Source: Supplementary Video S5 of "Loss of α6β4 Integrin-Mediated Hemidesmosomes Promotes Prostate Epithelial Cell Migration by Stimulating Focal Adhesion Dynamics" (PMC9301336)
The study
The authors use human prostate epithelial cell lines, benign RWPE1 and malignant PC3 (from a bone metastasis), with α6- or β4-integrin removed by CRISPR-Cas9. These integrins form hemidesmosomes, which anchor cells to the matrix. The authors study cell migration and focal adhesions in these cells.

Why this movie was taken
It is one of six movies (S1-S6) for single-cell tracking of sparsely seeded cells. The file has no caption or label; if the movies follow the paper's usual order of lines, this one is PC3 α6-integrin knock-out, but this is unsure. Cells were seeded on fibronectin-coated 6-well plates, left to settle for 15 h, and kept at 37 °C with 5% CO2. Single panel, phase contrast, 10x objective, no fluorescent marker. One frame every 2 min for 3 h (91 frames). No clock or scale bar is visible in the frames seen.

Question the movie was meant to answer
How do individual cells of this line move over 3 h, in speed, direction and distance, and what do their edges do?

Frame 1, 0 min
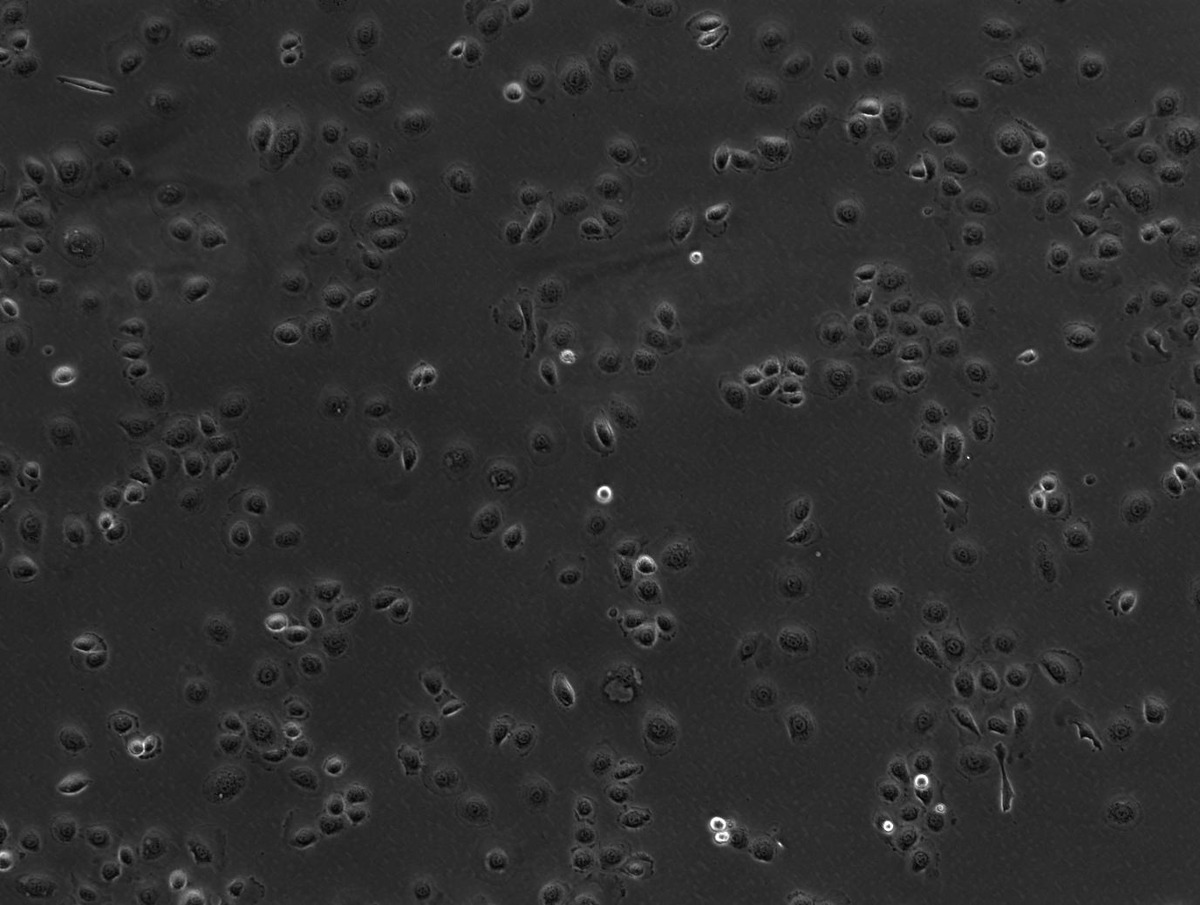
These are human prostate epithelial cells, probably PC3 lacking α6-integrin, although the line is not confirmed. Epithelial cells normally pair α6 with β4 to grip laminin and anchor keratin filaments through hemidesmosomes. Without α6, both α6β4 and α6β1 are lost, but receptors such as α5β1 can still bind the fibronectin coating and link it to actin through focal adhesions. To crawl, a cell pushes out a lamellipodium by actin polymerization, anchors it with new adhesions, and uses myosin to pull its body and release its rear. The movie asks how fast and how persistently cells do this when hemidesmosomal anchorage is probably missing.

After 15 h, most cells have attached and spread: a dense nuclear region sits within a thin, often ragged skirt of lamella. Many are nearly round in outline, suggesting no dominant front yet, while a few are polarized, with a fan-like edge or a long, narrow body. Many cells stand alone, but others touch in loose islands, where neighbours could restrict their movement. Scattered rounded, highly refractile cells have little spread contact; they may be in mitosis, weakly attached or dying. A single frame cannot separate these, nor show which edges are advancing.

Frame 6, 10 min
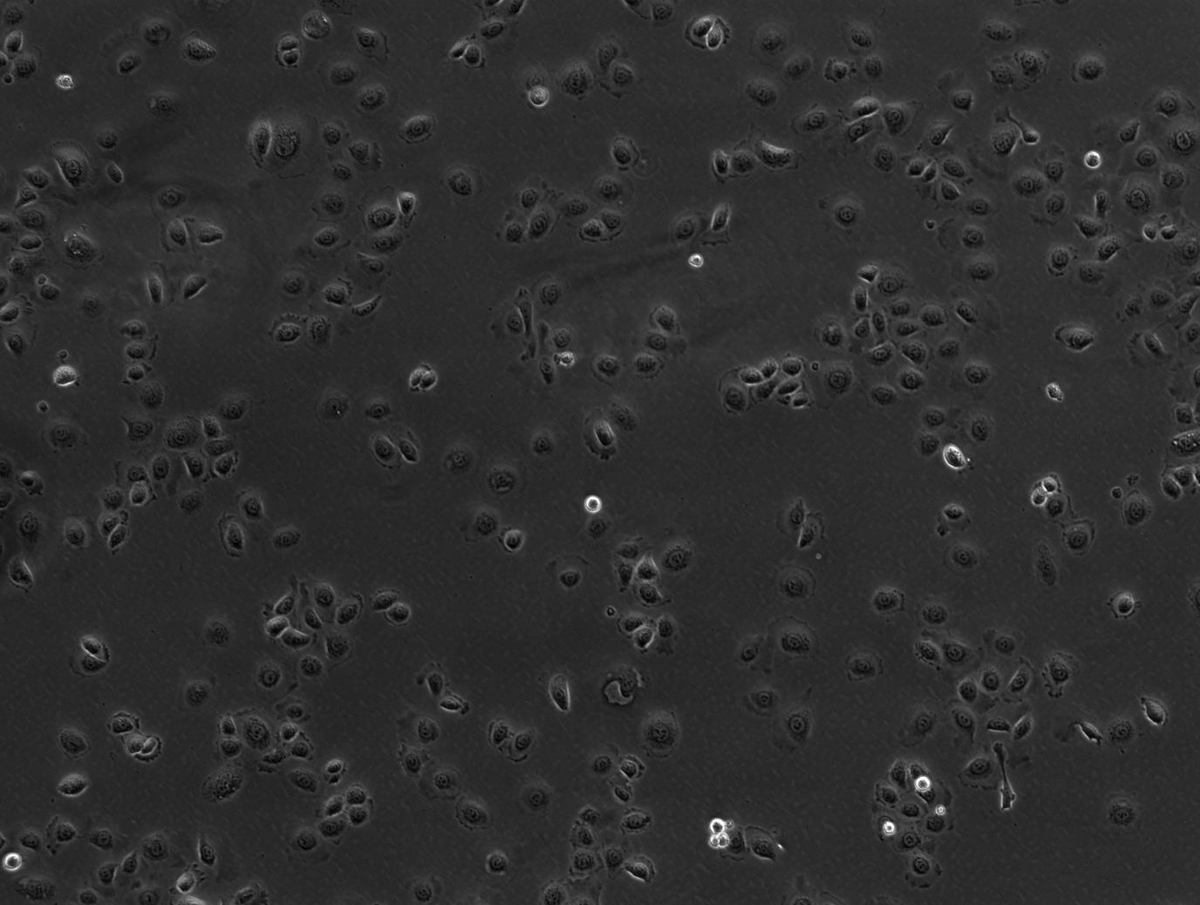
Most cells are remodelling their edges faster than they are relocating. Over 10 min their nuclei mostly stay within about a cell width of their starting points, while the thin lamellae change outline, fitting repeated actin-driven protrusion and withdrawal without a stable front. One isolated cell in the right half pulls in its spiky extensions and becomes compact, so actomyosin contraction probably outpaces adhesion there.

Below the large island, an elongated spread cell grows brighter from about 4 min and is a refractile oval by 10 min. Loss of flat contact could mean mitotic entry, but contraction or weakening adhesion would look the same, and no division is visible.

The refractile cells now separate into different behaviours. One small round cell leaves its tadpole-shaped neighbour and travels nearly two cell diameters without a lamella, probably drifting while loosely attached. Another, in a lower-central cluster, loses its bright rim and flattens, suggesting respreading. Drifting cells should not be counted as crawling.

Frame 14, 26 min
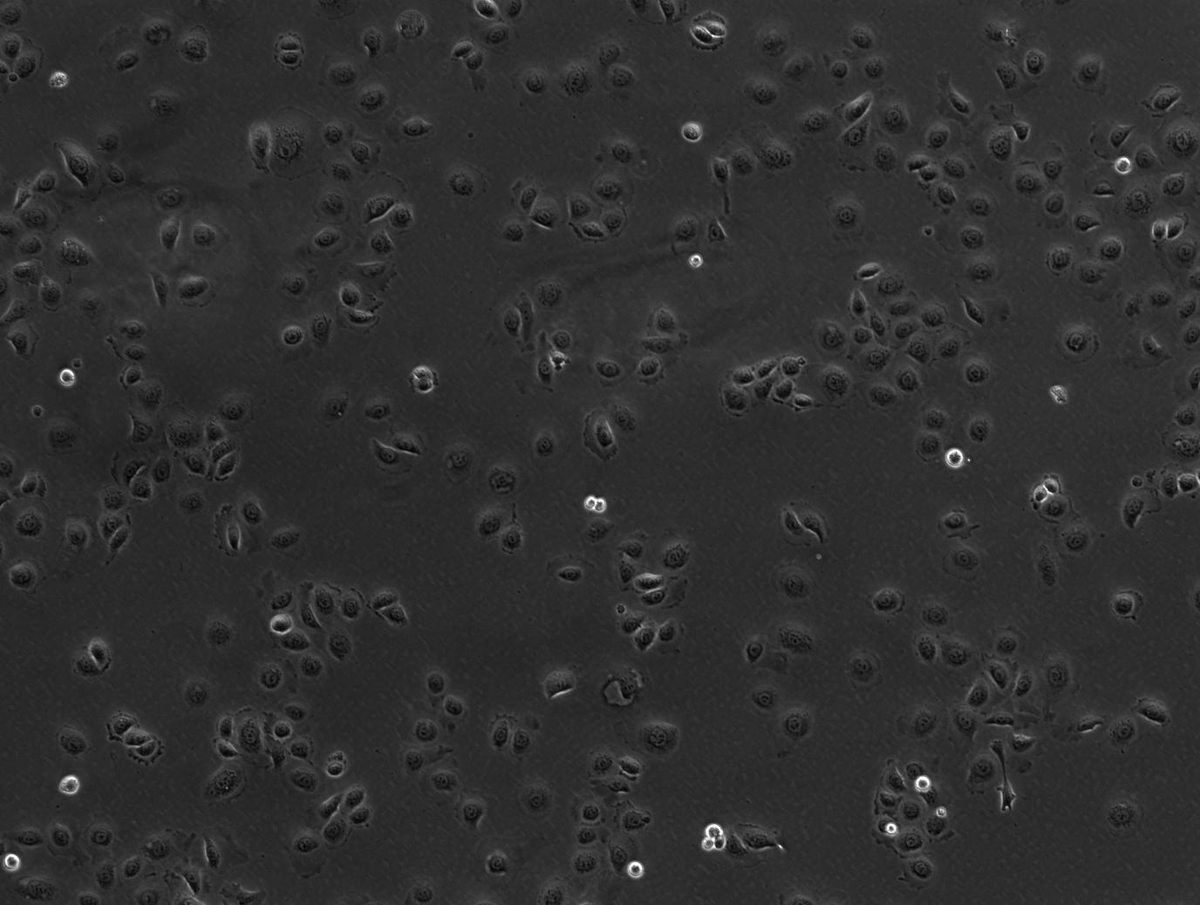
Several cells are probably entering mitosis, and one now appears to divide. The isolated round cell near the middle of the field stays single through 20 min, then becomes two similar, touching bright lobes by 24 min, fitting actomyosin-driven cytokinesis. The daughters have not respread. The oval cell below the large island has become a compact sphere, strengthening the mitotic-entry reading. At least three others round up too, including one inside the lower-left cluster, probably by releasing focal adhesions and tightening the actin cortex; detachment or death remains possible until they divide or respread.

Spread cells still remodel edges more than they travel. One in the left half fans out a broad, ragged lamella while its nucleus shifts little, so protrusion is not yet pulling its body forward.

A rounded cell in the upper centre travels several cell diameters without a lamella, then halts between 24 and 26 min; it was probably drifting and then snagged or reattached. Neither drift nor mitotic rounding measures crawling.

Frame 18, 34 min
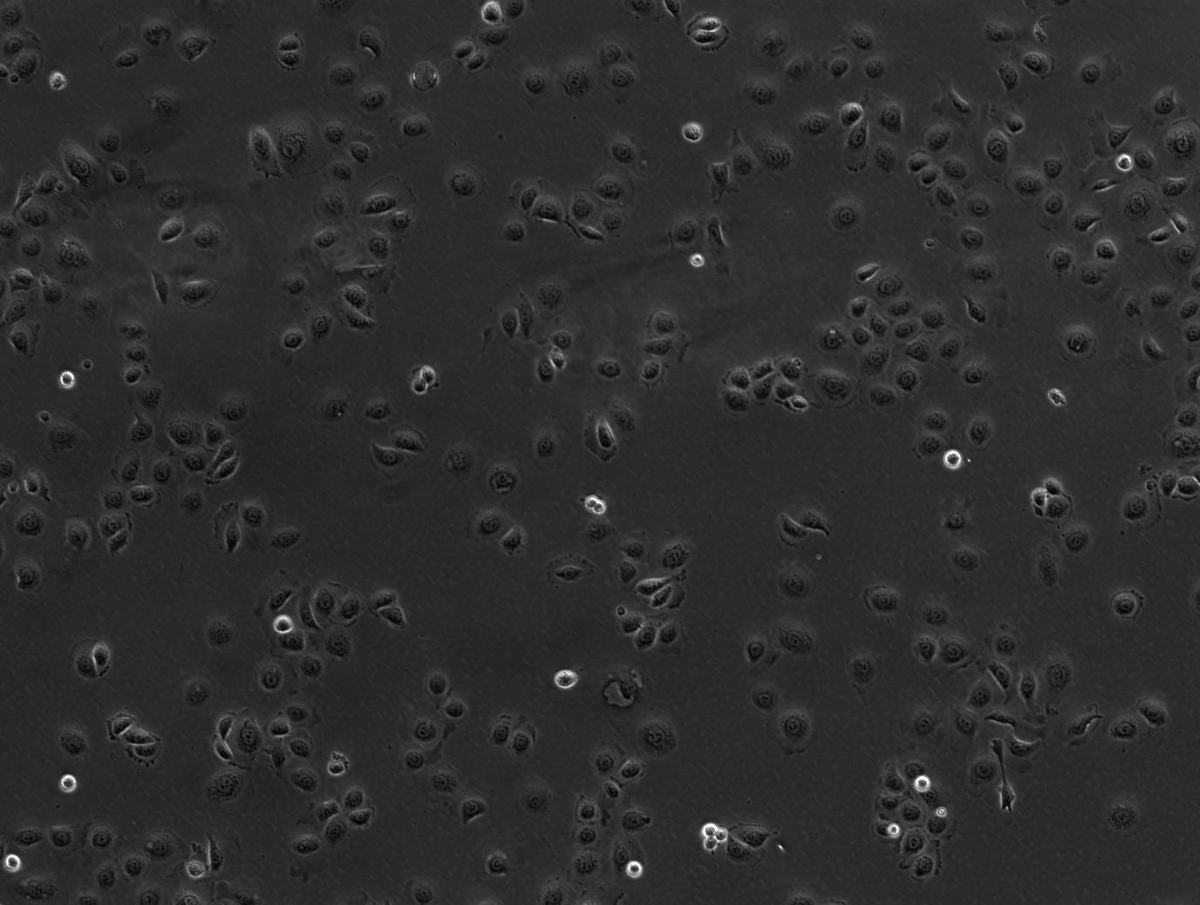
The population is still turning over its attachment faster than it is travelling. In the lower centre, a spread cell gradually withdraws its flat edge and by 34 min has become a bright, compact oval. An elongated cell in the upper right also rounds up. Cortical tension with loss of focal adhesions would explain both, as mitotic entry or as simple contraction.

The cell inside the lower-left cluster is now a sharper sphere, and the one below the large island remains spherical; neither has divided, so their mitotic reading is still unproven. The two midfield daughters stay touching and refractile 10 min after appearing, so respreading has not begun. A bright pair near the right edge does flatten and elongate, as daughters re-forming adhesions would, though its division was not established.

Just above the lower centre, another cell extends a ragged lamella while its body barely shifts: spreading without migration. A granular round cell near the top glides steadily without a lamella, probably drifting.

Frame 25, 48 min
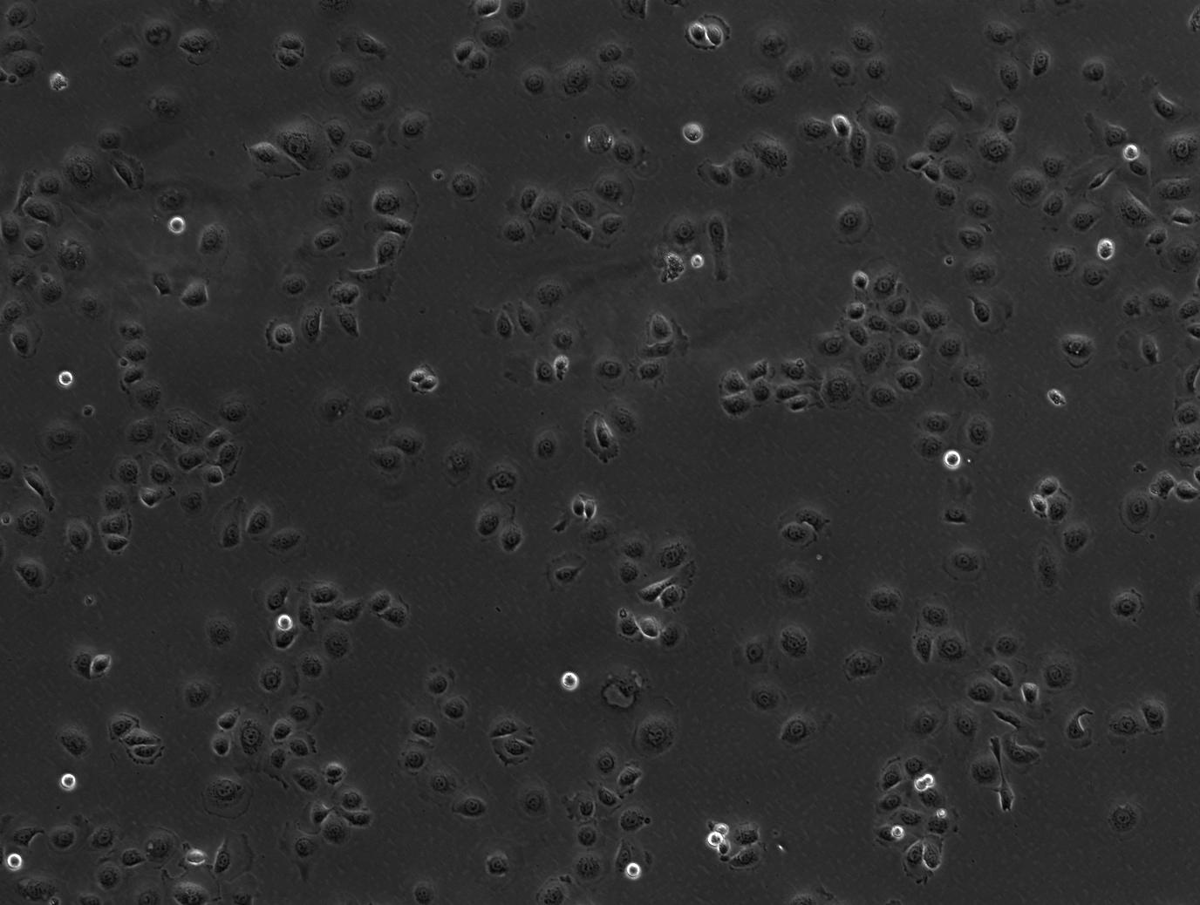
Cells are now passing through successive stages of rounding, division and respreading. The two midfield daughters have begun to reattach: from about 36 min, some 12-14 min after they separated, a thin lamella reaches out from the pair, and by 48 min both are losing their bright rims, probably as new integrin adhesions on fibronectin give actin protrusion a hold. In the crowded lower-right cluster, a bright sphere becomes two touching lobes by 48 min, fitting cytokinesis. The lower-central oval has tightened into a sphere, and an elongated cell in the upper left rounds up by about 40 min. Both fit mitotic entry but remain undivided, as does the sphere below the large island.

Most spread cells still reshape their edges while their nuclei shift little. The longest journeys are passive. The granular round cell near the top keeps drifting for several diameters, and a blebbed clump, probably a dying cell or its remnants, floats in at 36 min and lodges beside a small bright cell by 40 min.

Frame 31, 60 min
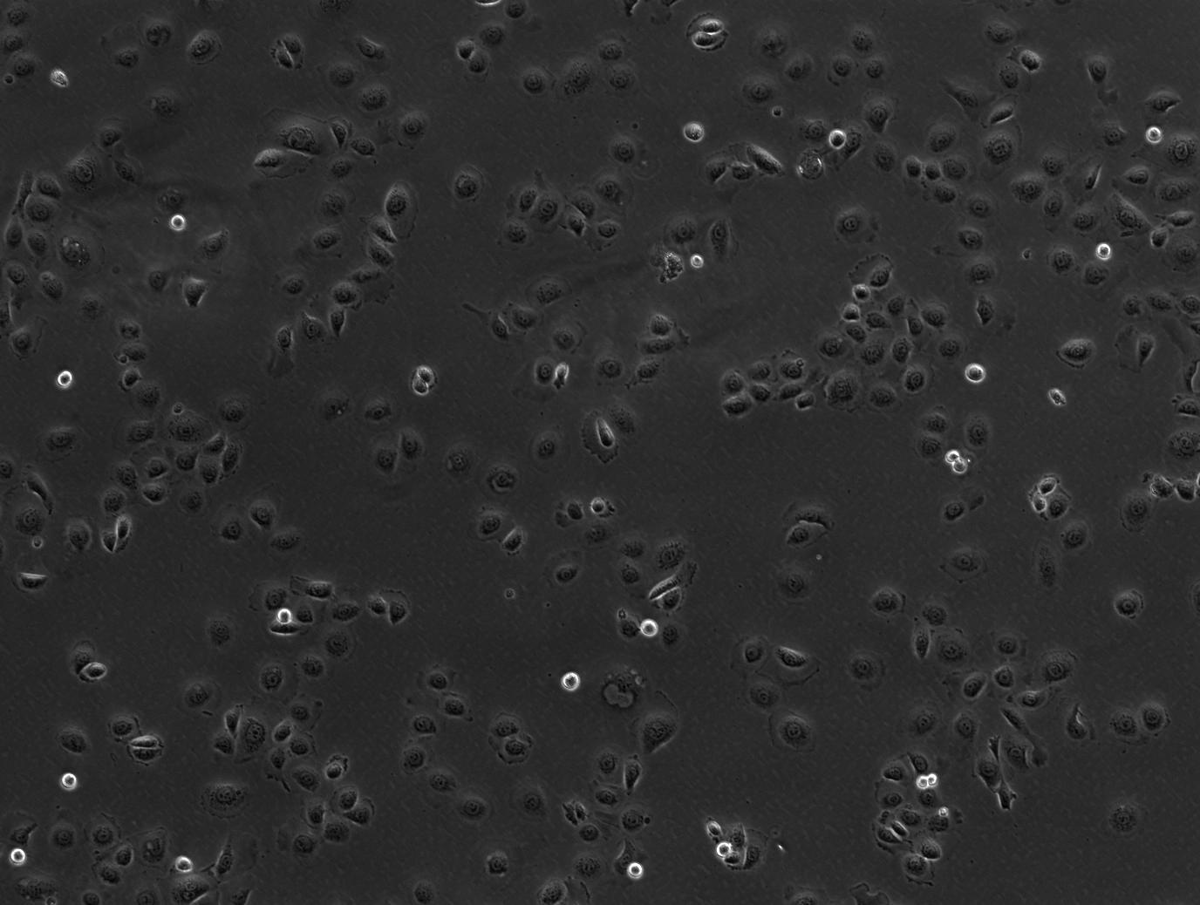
The sphere below the large island now divides, confirming the mitotic reading left open earlier. It elongates at 52 min and is two touching lobes by 54 min, so cytokinesis takes only a few minutes, whereas the rounded phase lasted much longer: about 45 min since the cell began to lose its flat contact. Its daughters remain refractile and unspread at 60 min.

At the island's right margin, a flat cell contracts to an oval by 54 min and a bright sphere by 60 min, probably as cortical myosin tension rises and focal adhesions are released. A lower-central cell and one in the upper right also become spheres; mitosis is likely but unproven. The lower-central sphere seen earlier is still undivided.

At the island's upper tip, a cell spreads a broad, ragged lamella into free space, perhaps because contacts suppress protrusion elsewhere, yet its body advances less than one diameter. The granular round cell travels roughly seven diameters without a lamella, still drifting.

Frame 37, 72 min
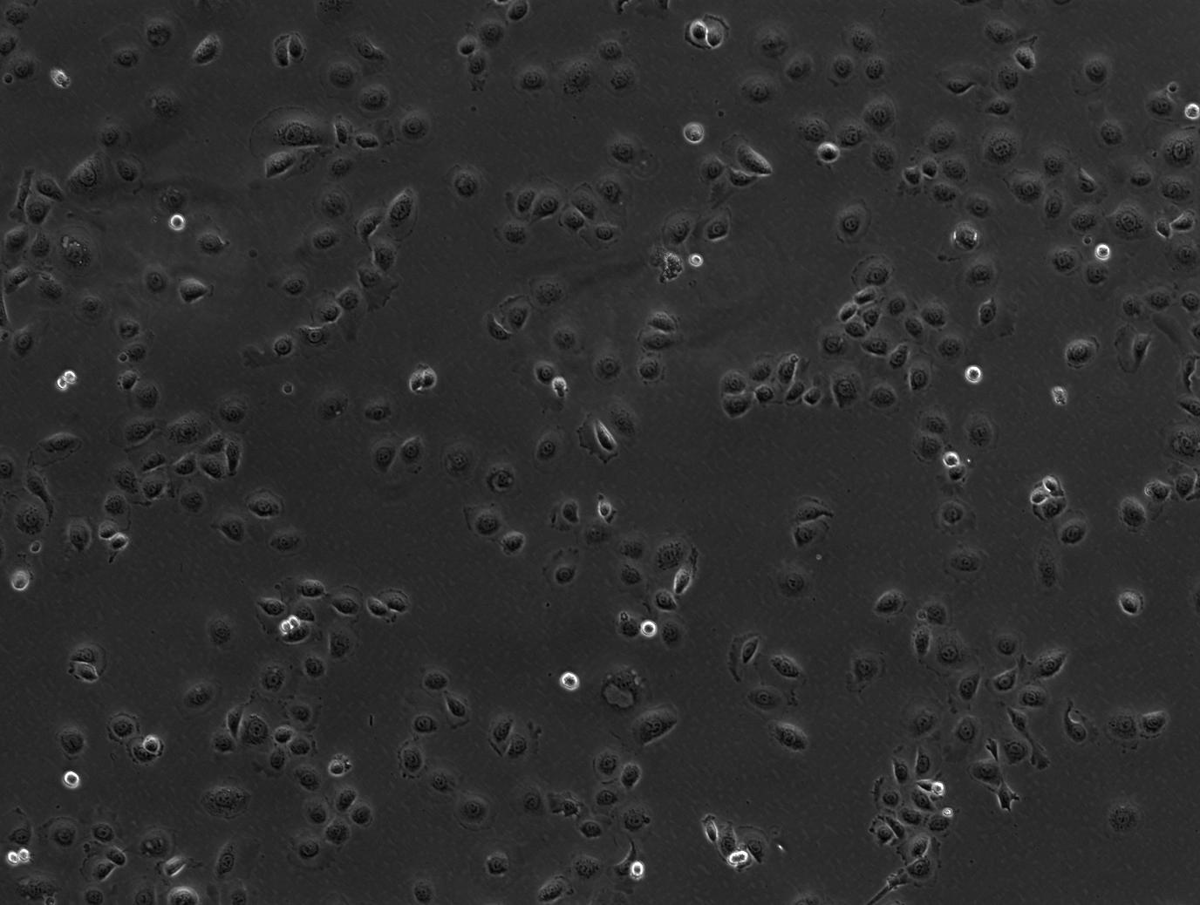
Cell division now outpaces visible migration. At least three more spheres resolve into touching lobes: an isolated one near the left edge by 64 min, the one inside the lower-left cluster by about 68 min, roughly 40 min after it began to round, and one in the lower-left corner by 68 min. The lower-left cluster cell's mitotic reading, left open earlier, is thus confirmed. The synchrony is probably chance in an actively cycling population, since other spheres, including the lower-central one and the one at the island's right margin, remain undivided.

The daughters born below the large island part ways in behaviour. From about 62 min, one loses its bright rim and flattens, while its sister stays round and refractile. The first probably re-formed adhesions on fibronectin sooner, so respreading is not strictly coupled between sisters.

Flat cells near the left edge and at the lower right round up, possibly entering mitosis. Most spread cells remodel their lamellae around nearly stationary nuclei. The granular cell travels another six or so diameters past attached neighbours without a lamella, and a bright sphere at the upper right also shifts, both probably drifting.

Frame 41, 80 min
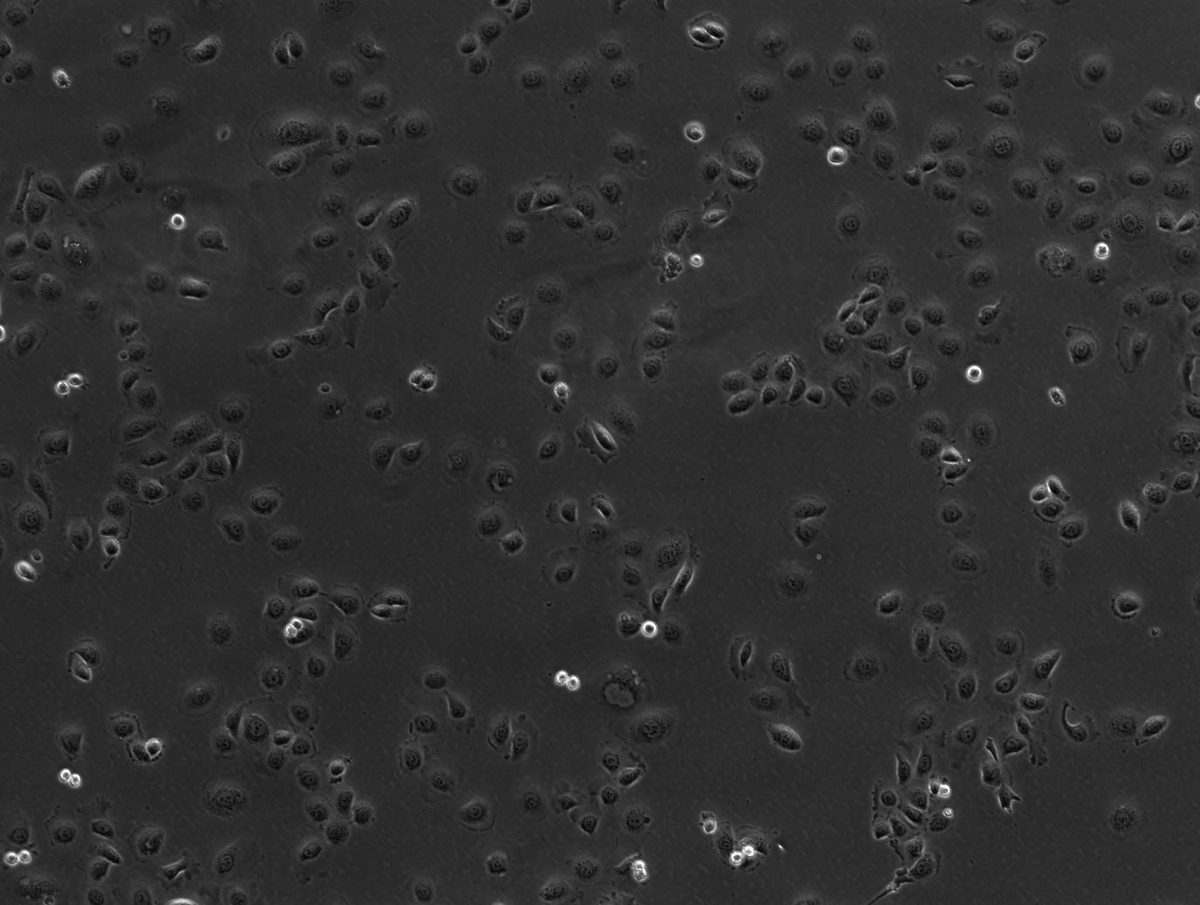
Spheres left open earlier are now completing cytokinesis, which strengthens the mitotic reading of rounding in this population. The isolated lower-central sphere becomes two touching lobes by 76 min, and one in the lower left follows by 78 min. A third, near the bottom centre, also elongates and probably divides. The sphere at the large island's right margin and another in the lower centre remain single.

The lagging daughter below the island now loses its spherical form by 80 min, while its sister briefly extends finger-like protrusions. Respreading thus began at least 10 min apart in the two sisters, probably reflecting when each regained a hold on fibronectin. Two right-hand cells also flatten, sending ragged lamellae around nearly stationary bodies, whereas a cell in the upper right tightens from an oval into a sphere.

The granular cell drifts onto an attached neighbour and stalls there from 76 min, perhaps snagged or weakly adherent. It extends no lamella, so its halt does not revise the reading of passive transport.

